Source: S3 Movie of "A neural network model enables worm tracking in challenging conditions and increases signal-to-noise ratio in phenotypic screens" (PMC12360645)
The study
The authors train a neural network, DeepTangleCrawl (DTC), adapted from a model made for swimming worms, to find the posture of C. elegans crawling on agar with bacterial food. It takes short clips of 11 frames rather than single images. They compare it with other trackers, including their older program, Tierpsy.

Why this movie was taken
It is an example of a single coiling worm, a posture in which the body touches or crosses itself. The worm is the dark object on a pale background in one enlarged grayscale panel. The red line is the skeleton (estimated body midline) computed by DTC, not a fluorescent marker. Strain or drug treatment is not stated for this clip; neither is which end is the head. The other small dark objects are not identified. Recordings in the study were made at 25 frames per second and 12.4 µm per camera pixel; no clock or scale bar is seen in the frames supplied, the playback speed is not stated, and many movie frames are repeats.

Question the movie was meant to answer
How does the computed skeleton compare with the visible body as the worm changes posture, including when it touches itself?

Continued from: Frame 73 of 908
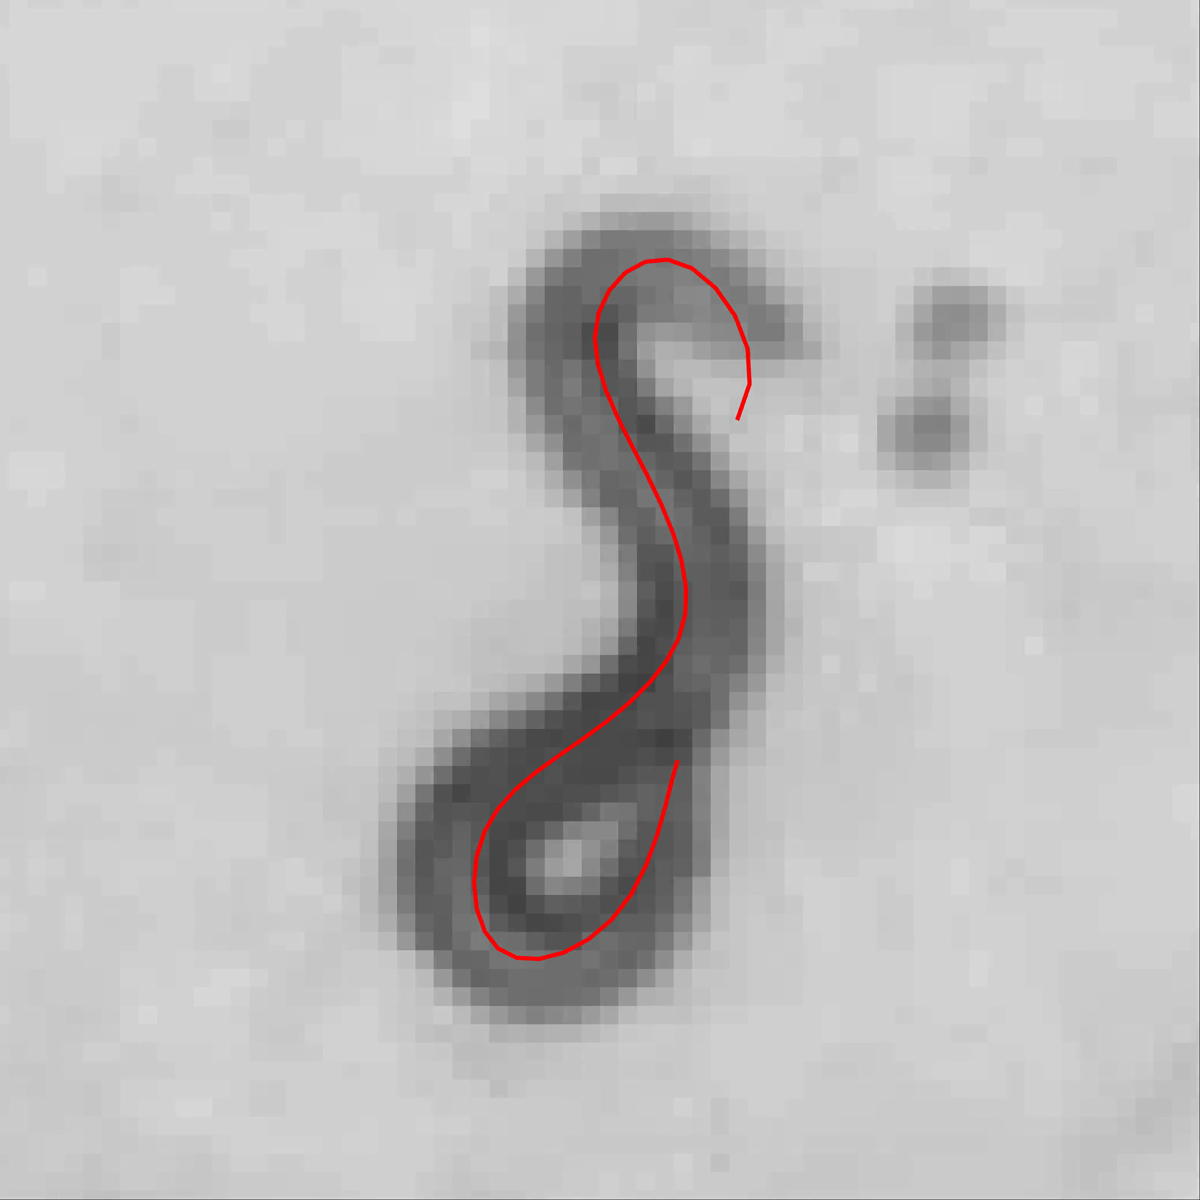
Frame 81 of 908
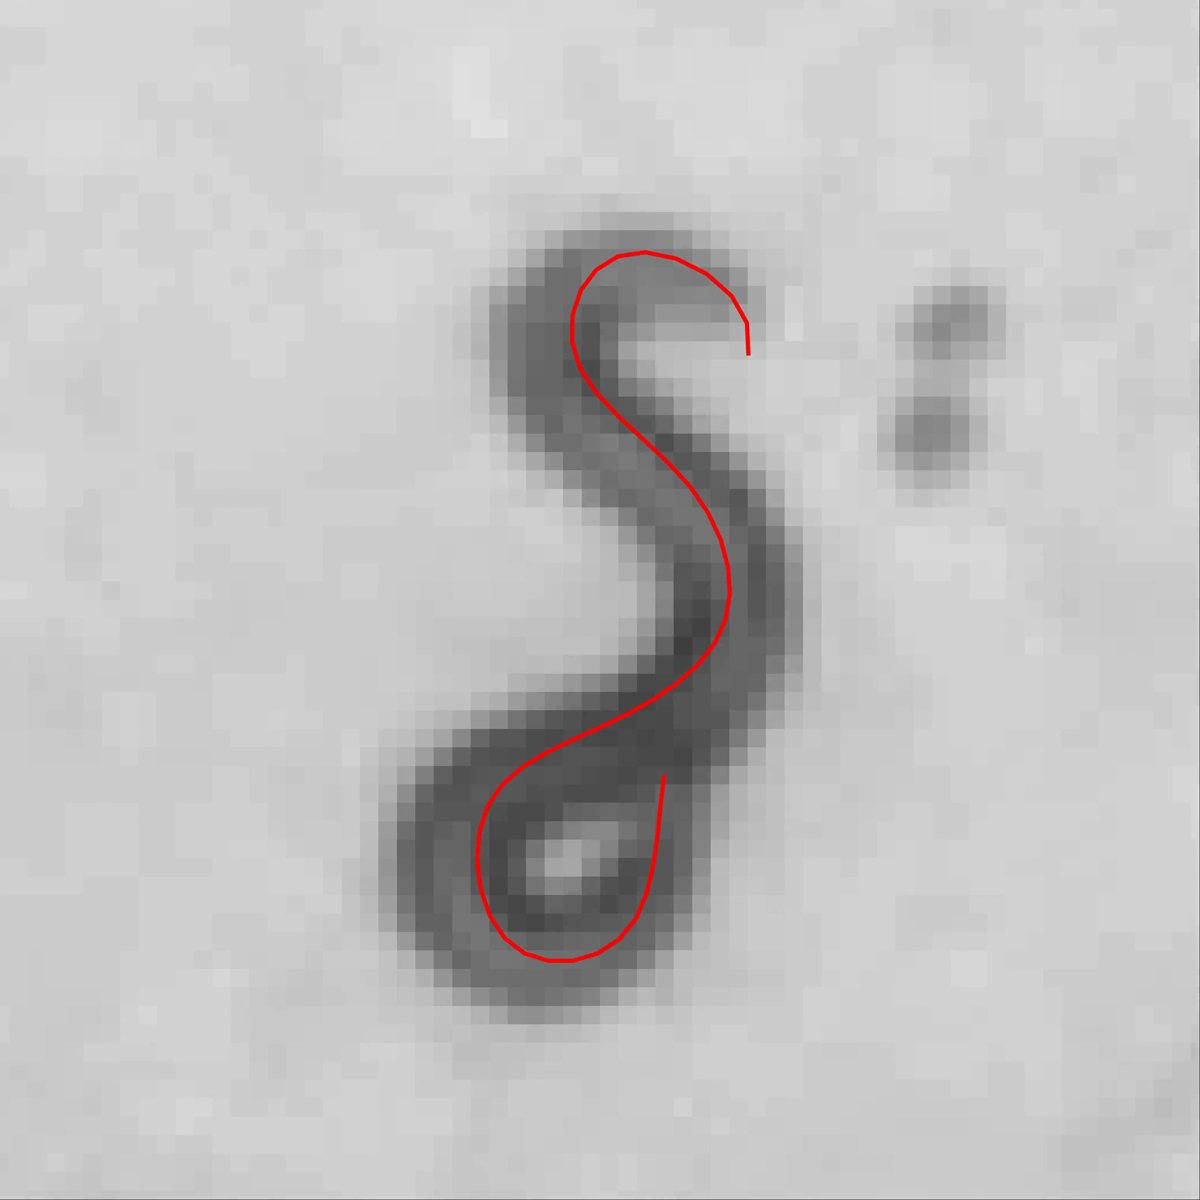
The worm deepens its S on both sides: the neck bulges farther over the larger loop while the hook's outer flank moves the opposite way, so the body between them lies more crosswise. Muscle is probably still shortening on each bend's concave side, those sides being opposite one another along the body. The paler tip steadily draws in and its arm shortens. This strengthens the idea that the growing S takes up body length, although some body could also be sliding tipward-to-loopward along its own curve.

The neck's bend still peaks at about the same place, so the movement is mostly growth in amplitude, without clear wave travel. The larger loop and its agar pocket stay put, so that half remains coiled and seems to act as an anchor.

The skeleton follows the deeper S near mid-body, and its overshoot at the paler tip shrinks to a short downturned hook. Its other end shifts slightly inward along the closed loop, but the body there shows no matching movement.

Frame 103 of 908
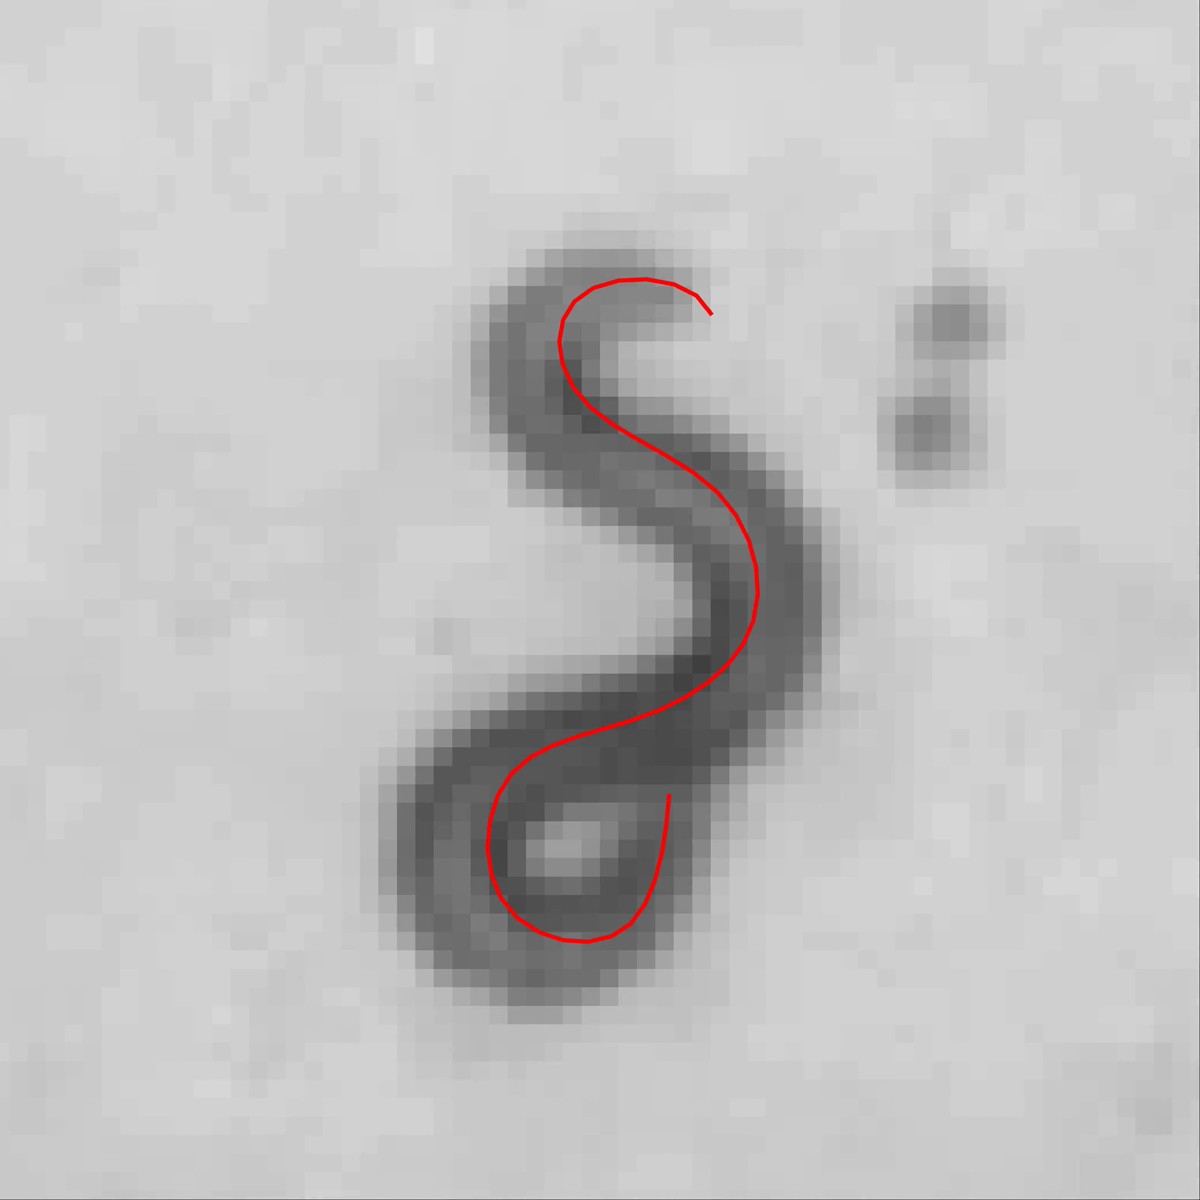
The worm deepens its S a little more, then nearly stops, as if its bends are reaching a limit. The neck bulges farther outward and the hook's top drops toward the larger loop by roughly a quarter of a body-width, so the stretch between them lies more crosswise. Most of this comes early; later the bulge holds its place while the paler tip creeps inward. Muscle on each concave side is probably still active, but now balanced by the stiffness of the pressurised body and the agar's resistance. Repeated movie frames could exaggerate the slowing.

The bulge still peaks at the same level, so no travelling wave has begun. The larger loop stays closed around a similar patch of agar, which favours the growing S taking up body length over sliding through the loop.

The skeleton's overshoot shrinks almost to the visible tip. Around the larger loop it pulls inward, although the body there has not tightened.

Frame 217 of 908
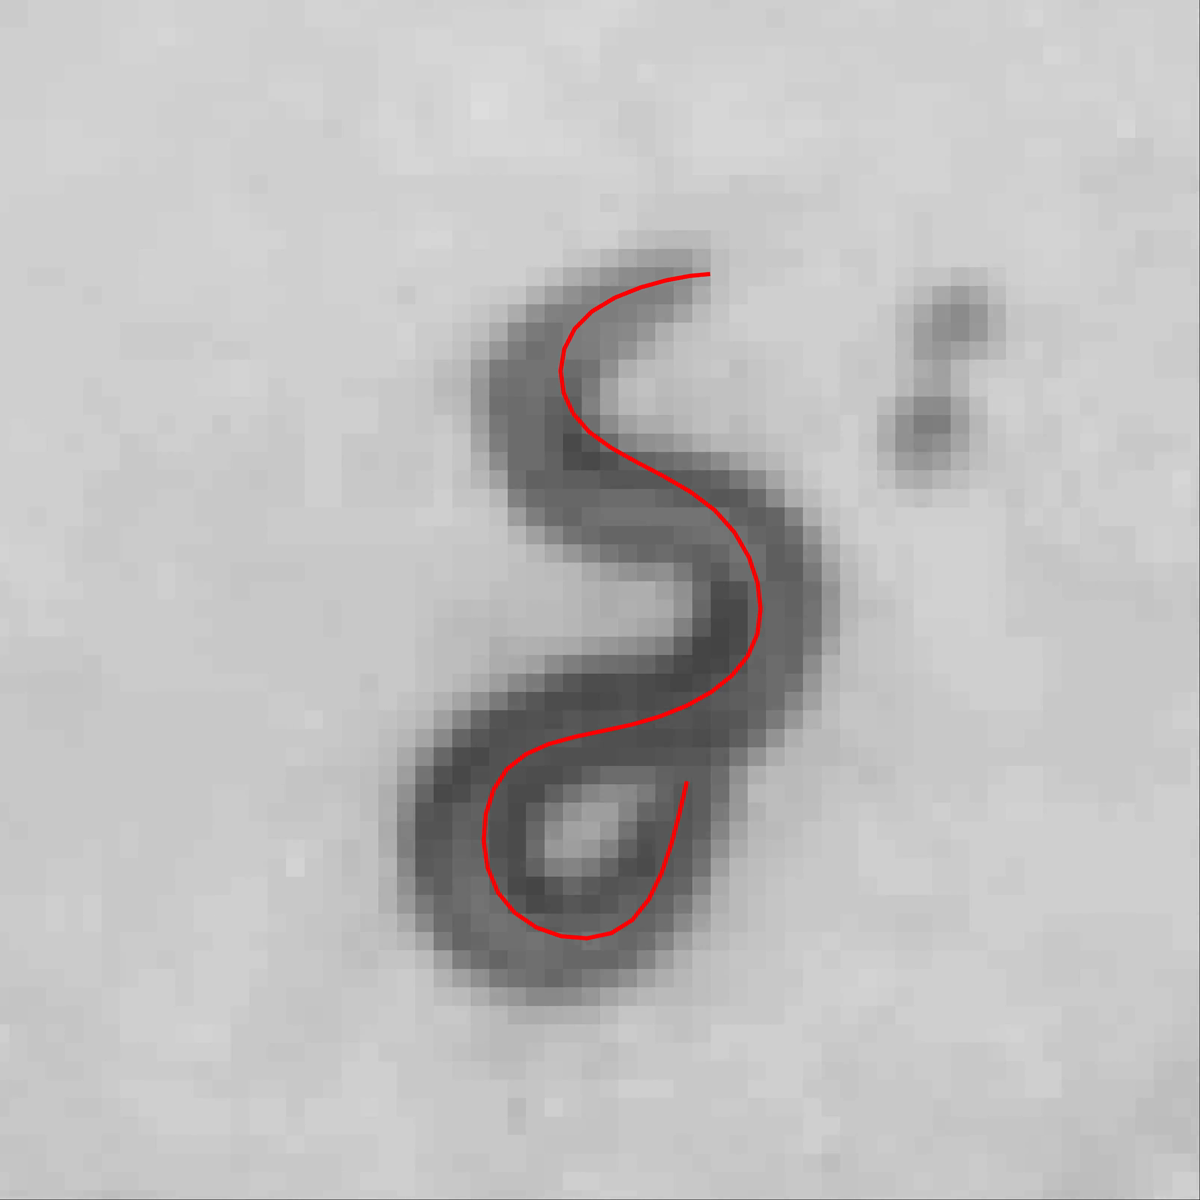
The worm slowly uncurls its paler end while its hook shifts slightly away from that tip and the bend behind it holds its place. The tip gradually swings from curling inward to pointing obliquely outward. The hook now turns most sharply nearer the neck, by about a quarter of a body-width. The notch on the concave side of the neck's bulge narrows, but the bulge itself stays at the same level. Curl-side muscle near the tip is probably relaxing while shortening persists at the next bend.

If the paler end is the head, a bend moving from head to tail would suit forward crawling, the opposite of the direction I considered earlier. Here only the hook moves, as it would if the tip simply unrolled, so no travelling wave is shown and the worm has not travelled. The larger loop stays closed, although its agar pocket widens and lengthens toward the closure, so that half is not entirely fixed and may be slackening.

The skeleton follows the uncurling and now ends close to the visible tip, but still hugs the inner side of the hook and loop.

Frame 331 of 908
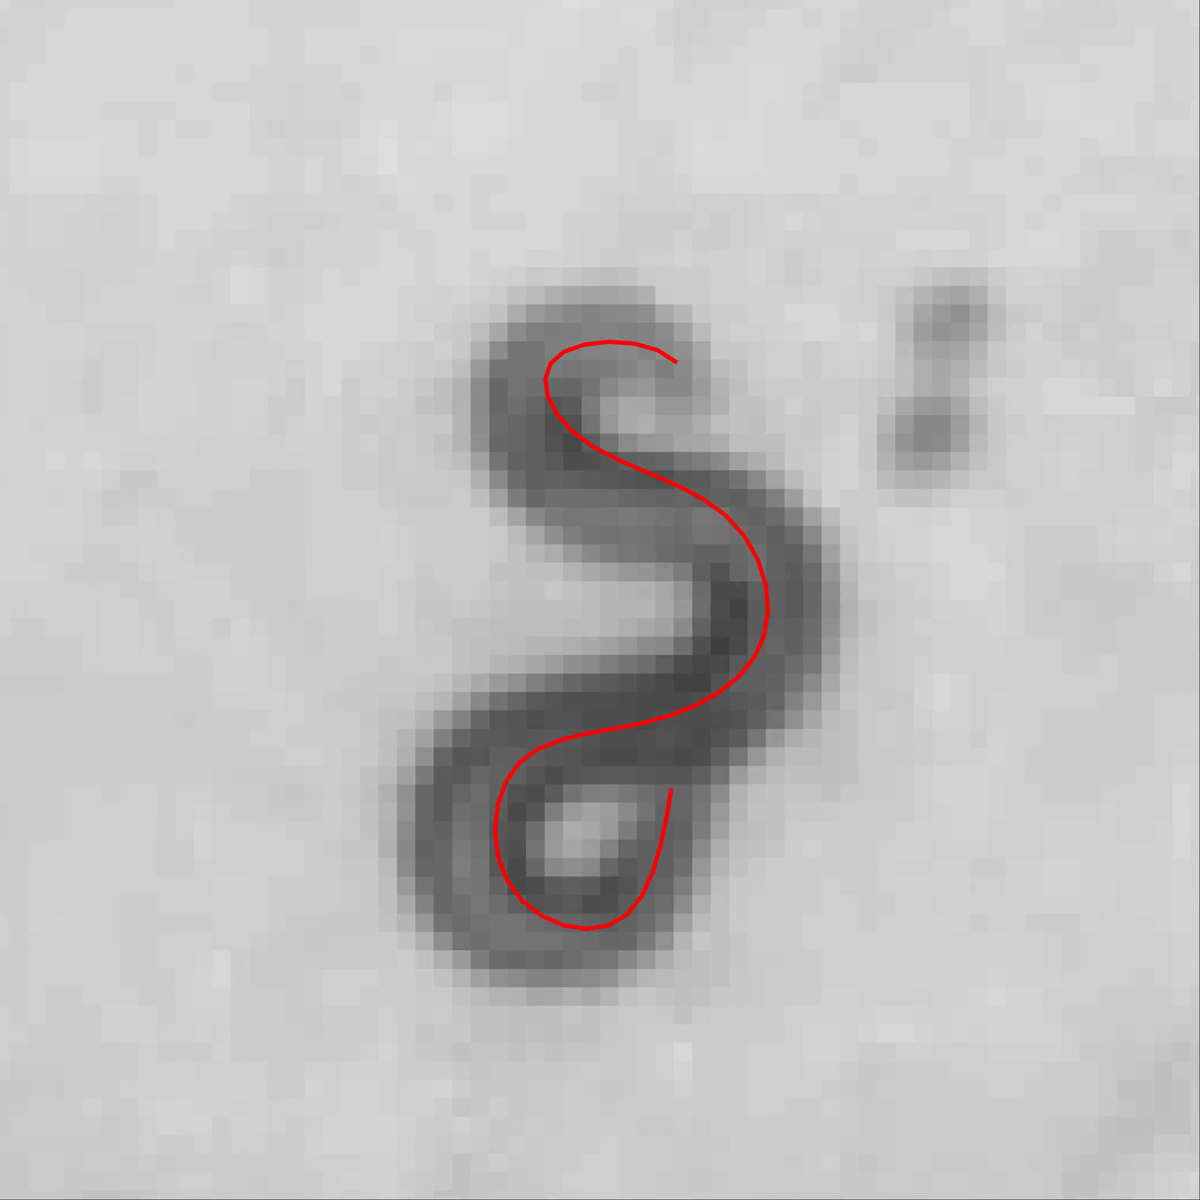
The worm reverses the uncurling of its paler end and bends it back into a hook, while the rest of the body holds its shape. The tip turns inward mainly in the first half of the interval, then nearly stalls, leaving a small notch of agar open between tip and neck. Muscle on the inner side of this end is probably shortening again.

The neck's bulge and the closed loop hardly move, so the new bend stays local. In other work, *C. elegans* head and neck muscles are driven by their own motor neurons, such as the SMD cells used in steering (PMC6010301), so the head can swing partly independently of the body. The pattern modestly favours the paler end being the head, though a tail could also curl. The hook has not passed its bend on to the neck, so forward crawling gains no support here.

The skeleton turns inward slightly before the visible tip, dipping off its inner edge midway, and finally ends just short of it rather than overshooting.

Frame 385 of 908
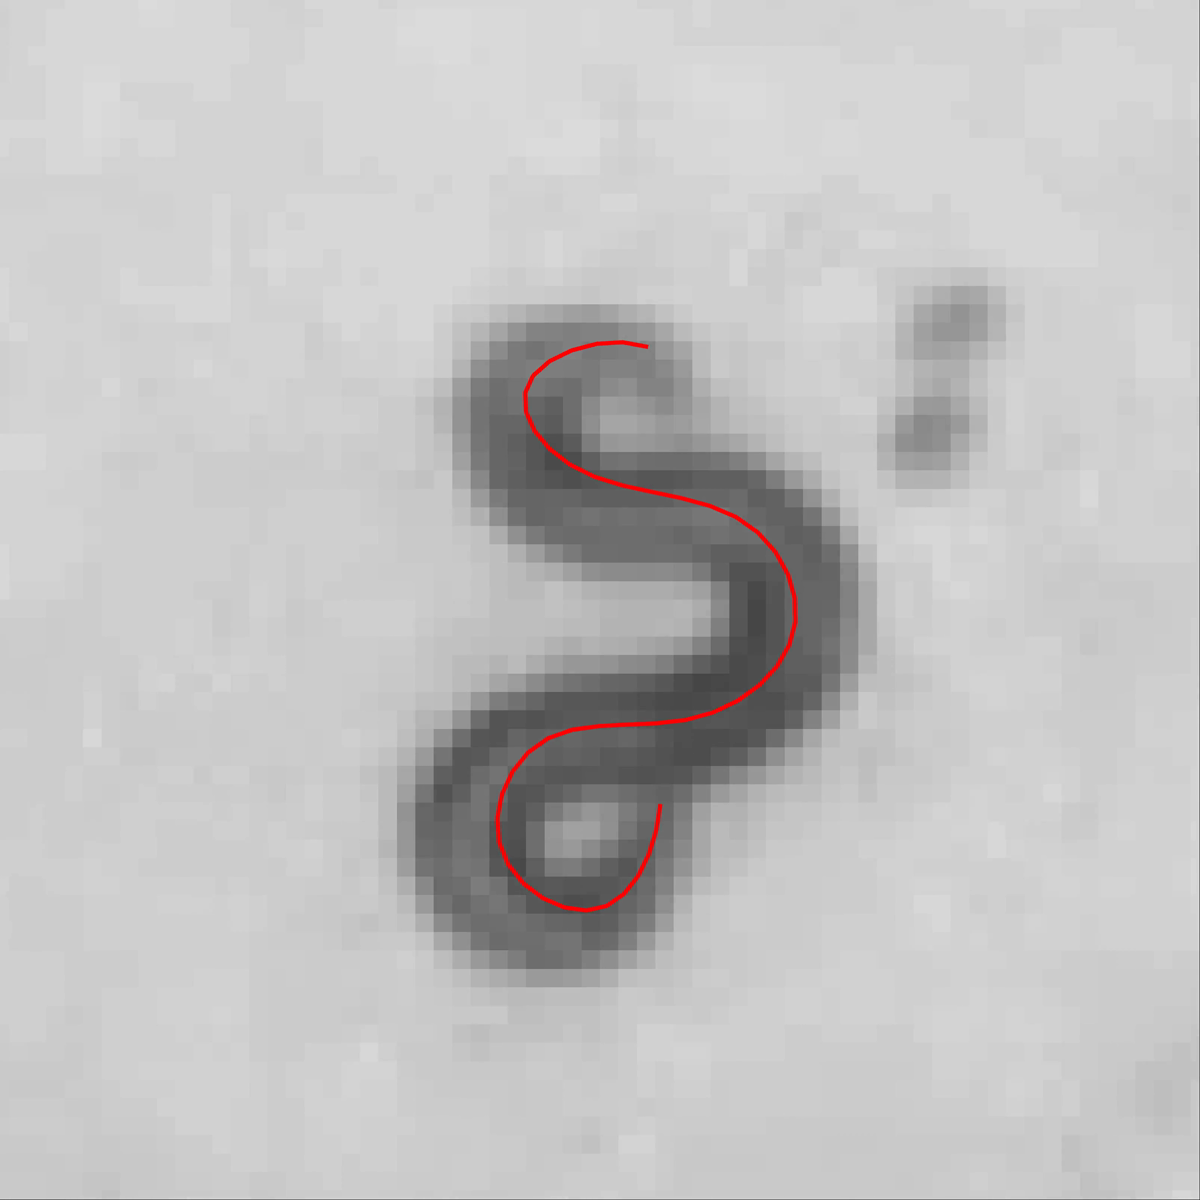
The worm is deepening its S again, this time with the larger loop tightening. The neck's bulge moves outward steadily by about a fifth of a body-width while the hook's outer flank shifts the opposite way by less, so muscle on each bend's concave side is probably shortening further. The stall I noted after the first deepening was therefore a pause, not a limit.

The loop's closing limb moves inward and its base rises, shrinking the agar pocket to less than half, while its opposite flank stays put. Inner-side muscle may be tightening the loop, or the growing S may be drawing body out of it. The limb between loop and neck pales slightly, as if the darkest mid-body stretch were moving on toward the neck, which favours drawing. Withdrawal of the darker end would support it further, but that end is still not resolved. Either way, this loop is not the fixed anchor I suggested.

The paler tip stays hooked close to the neck as its bend's top drops slightly. The skeleton follows the deeper S but now stops shorter of that tip, missing its downturn, and still hugs the loop's inner side.

